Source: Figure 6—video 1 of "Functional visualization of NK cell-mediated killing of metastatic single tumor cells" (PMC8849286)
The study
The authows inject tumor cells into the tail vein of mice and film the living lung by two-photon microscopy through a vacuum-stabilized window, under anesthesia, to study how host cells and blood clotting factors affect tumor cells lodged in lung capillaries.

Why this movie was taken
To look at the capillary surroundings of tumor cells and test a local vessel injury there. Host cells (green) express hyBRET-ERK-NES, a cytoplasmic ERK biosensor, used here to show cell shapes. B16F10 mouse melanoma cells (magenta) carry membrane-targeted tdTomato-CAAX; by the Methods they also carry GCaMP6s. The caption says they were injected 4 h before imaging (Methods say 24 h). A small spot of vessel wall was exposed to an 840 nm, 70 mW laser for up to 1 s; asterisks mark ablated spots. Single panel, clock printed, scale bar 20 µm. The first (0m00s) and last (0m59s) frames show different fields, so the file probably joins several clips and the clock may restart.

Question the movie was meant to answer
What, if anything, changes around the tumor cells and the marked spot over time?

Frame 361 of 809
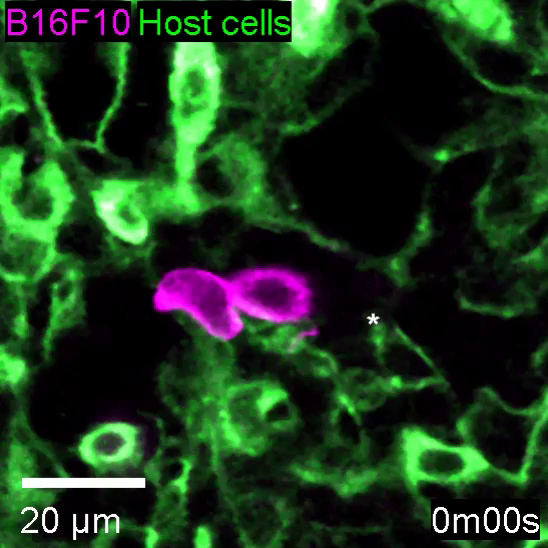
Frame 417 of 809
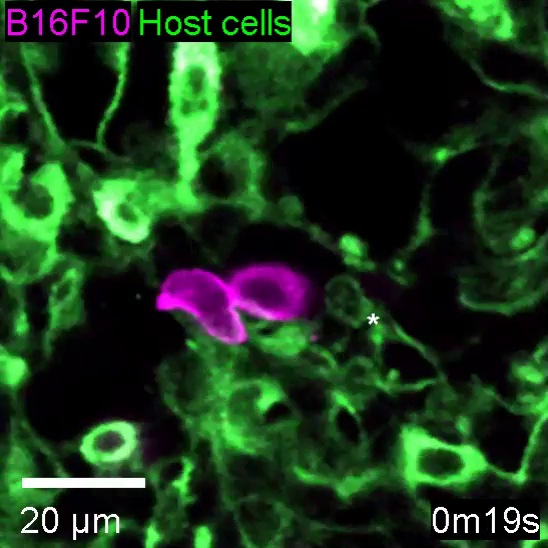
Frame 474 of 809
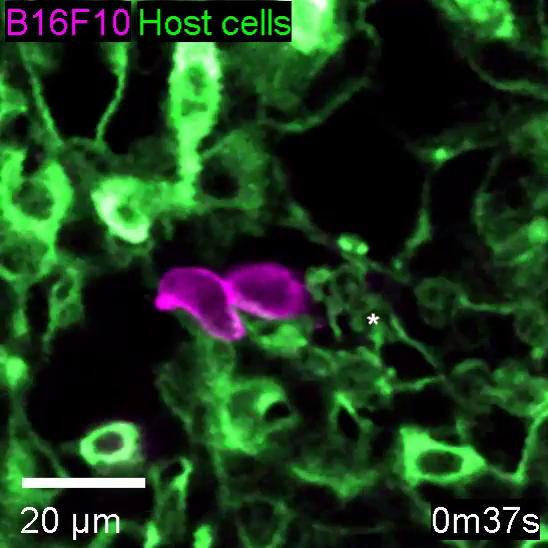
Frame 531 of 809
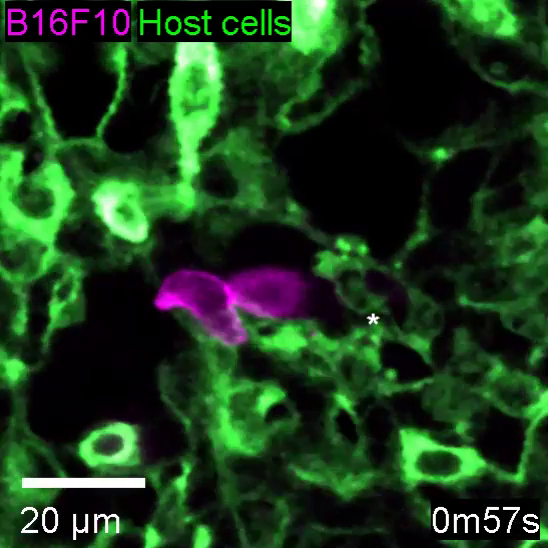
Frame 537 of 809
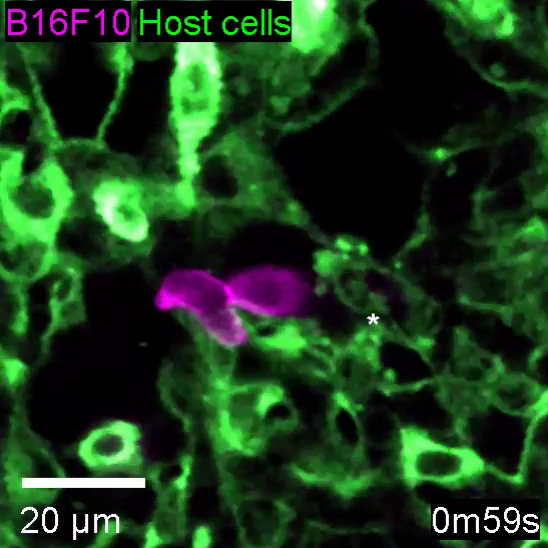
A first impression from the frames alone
Host bodies dock directly on a tumor cell and one spreads into a cap, before the main clot gets near. Recorded in my summary review of Cell-1 (frames not on these sheets): a body about 2.5 µm wide docks at 17-18 s, partly spreads into a thin cap that lasts until about 56 s, and a bead lodges at the tumor-wall junction from 37 s. Spreading after contact is known platelet behaviour. Inference: activated platelets released or primed by a remote injury may coat a tumor cell without the clot growing onto it, which would be a direct route to shielding or to delivering thrombin to its surface.

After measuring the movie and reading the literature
Platelet-sized bodies briefly stick to a tumor cell
In one of three filmed sites, two platelet-sized bodies landed on or beside a melanoma cell nearly 30 µm from a laser injury, one leaving a patch that came off about 38 seconds after landing and one staying to the end; whether the injury caused either landing is untested.

The test the injury claim needs, landings with and without injury, cannot be run: the clip starts after the laser, and there is no platelet label and no z-stack. What follows is what can be seen, in one cell.

When a lung capillary wall is injured, platelets build a clot there. Do any reach a melanoma cell lodged nearly 30 µm away before the clot does? In 1 of 3 clips, yes, twice. A green body of about 4.3 x 2.3 µm appears off the vessel-facing rim at 16.6 s and touches it by 17.9 s; green just outside that rim jumps from below 10 to 157 units. At 36.4 s a second body, about 2.7 x 2.5 µm, lodges in the corner between tumor and wall and stays to the end. The clot keeps about 22 µm from the cap until 53 s.

The first reader's 'spreading' needs correcting. The signal stretched to about 9 µm, then split; the larger part was gone by 30 s, and a small patch slid along the rim and came off at 54-56 s. It left as the clot surged and as an inward dent of up to 2.4 µm passed along that tumor membrane. One plane cannot say which caused which, and Cell-3's open face showed no such dent.

Is the tumor special? Beads sit by an ordinary wall 35 µm from the injury in the first frame, though that frame is already after injury. A matched search found 2 landings on 38 µm of open tumor rim and 1 non-clot event on 54 µm of bare wall. The tumor landings lasted longer, 38 s and at least 22 s against about 5 s, which leans against pure chance, but 2 against 1 settles nothing. Cell-2 has one lasting contact, from an aggregate beside the marked spot, and Cell-3 none on its open face. The two other movies opened lack the needed labels.

The authors write that microthrombi were rarely seen around tumor cells even with a laser-made clot nearby. Their 'After' panel of this cell shows the corner bead; their drawing leaves it out. Two small bodies do not contradict 'rarely'. The nearest paper opened reports that B16F10 binds no more platelets than passive beads in vitro, which would fit scarce, short contact.

Most likely these are platelets, by inference, sticking by chance in a thrombosing field. Next: count landings per minute on tumor and bare wall, before and after injury, with a platelet label and fast z-stacks.

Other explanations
1. Platelets primed or released by the remote injury stick to the tumor cell (reader's inference): about 17%. For: both landings follow the injury; the single 'Before' still has no cap or bead; longer stay on tumor than on bare wall. Against: isolated landings in 1 of 3 clips only; no accumulating coat (one of two gone within 40 s); beads by a remote wall at 0 s; B16F10 reported to bind no more platelets than passive beads in vitro. Decisive test (rate without injury) not possible here.
2. Host-cell fragments or debris rather than platelets: about 8%. For: the label is in all host cells. Against: size and likeness to clot bodies.
3. Bodies above or below the tumor, or a focus change: about 4%. For: single plane; the tumor outline changes slowly. Against: flattening and sliding along the rim; mask area 11,536-11,938 px.
4. GCaMP signal of the tumor cell: under 1%. The body arrives from outside; interior green 4.8-6.3.
For the membrane dent: true shape change, pressure or flow from the surging clot, or z-shift; cannot be told apart.

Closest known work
Nearest opened: PMC11091169 (passages), platelets and tumor cells in vitro by electron microscopy, in mouse lung and in zebrafish. Same: platelet binding to tumor cells, B16F10 included. Differs: B16F10 binds no more platelets than passive beads; the passages read have no laser injury and no second-scale landing on a lodged cell.
PMC5333841 (passages): B16-D5 melanoma, platelet GPIIb, intravital lung microscopy. Same: platelet-melanoma aggregates in lung vessels. Differs: scores arrest and aggregate size of labeled tumor cells; no vessel injury; single-platelet landings not described in the passages read.
PMC6433214 (opening only): platelet-cloaked tumor cells suppress NK cells.
PMC5664072 (opening only): review of platelet integrins in metastasis.
PMC8849286 (source, passages read): same cell, described as lacking microthrombus.
Left as new: only the second-by-second landing, splitting and release on one lodged cell beside, but not touching, a clot.

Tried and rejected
Simple spreading of one body into a 9 µm cap: rejected in part; the signal split and the main body was gone by about 30 s.
Equal docking on tumor and wall: neither shown nor refuted. The matched search gave 2 tumor landings on 38 µm and 1 non-clot wall event on 54 µm, the tumor ones longer-lasting. The search covered three hand-drawn walls, started from an early baseline so it cannot score bodies already present, split the cap into four segments, gave edge detections at time 0, and did not pick up the brief septum-tip bead.
Rise of wall beads after injury: the fixed patch over the remote beads FELL from 42-49 to about 8-26 units; drift or focus may contribute.
Membrane dent: a mixed-color outline could have faked it; it remained with red only. Not found on Cell-3's open face; Cell-2 not settled because of touching cells.
GCaMP entry after contact: interior green flat, no positive case to validate.
New-stationary-green maps were mixed with tissue drift and not used to count.
Clot distances after 54 s unreliable because the component breaks up.
The fixed patch on the cap is negative because the magenta rim moves through it; the rim-following measure of a check was used.

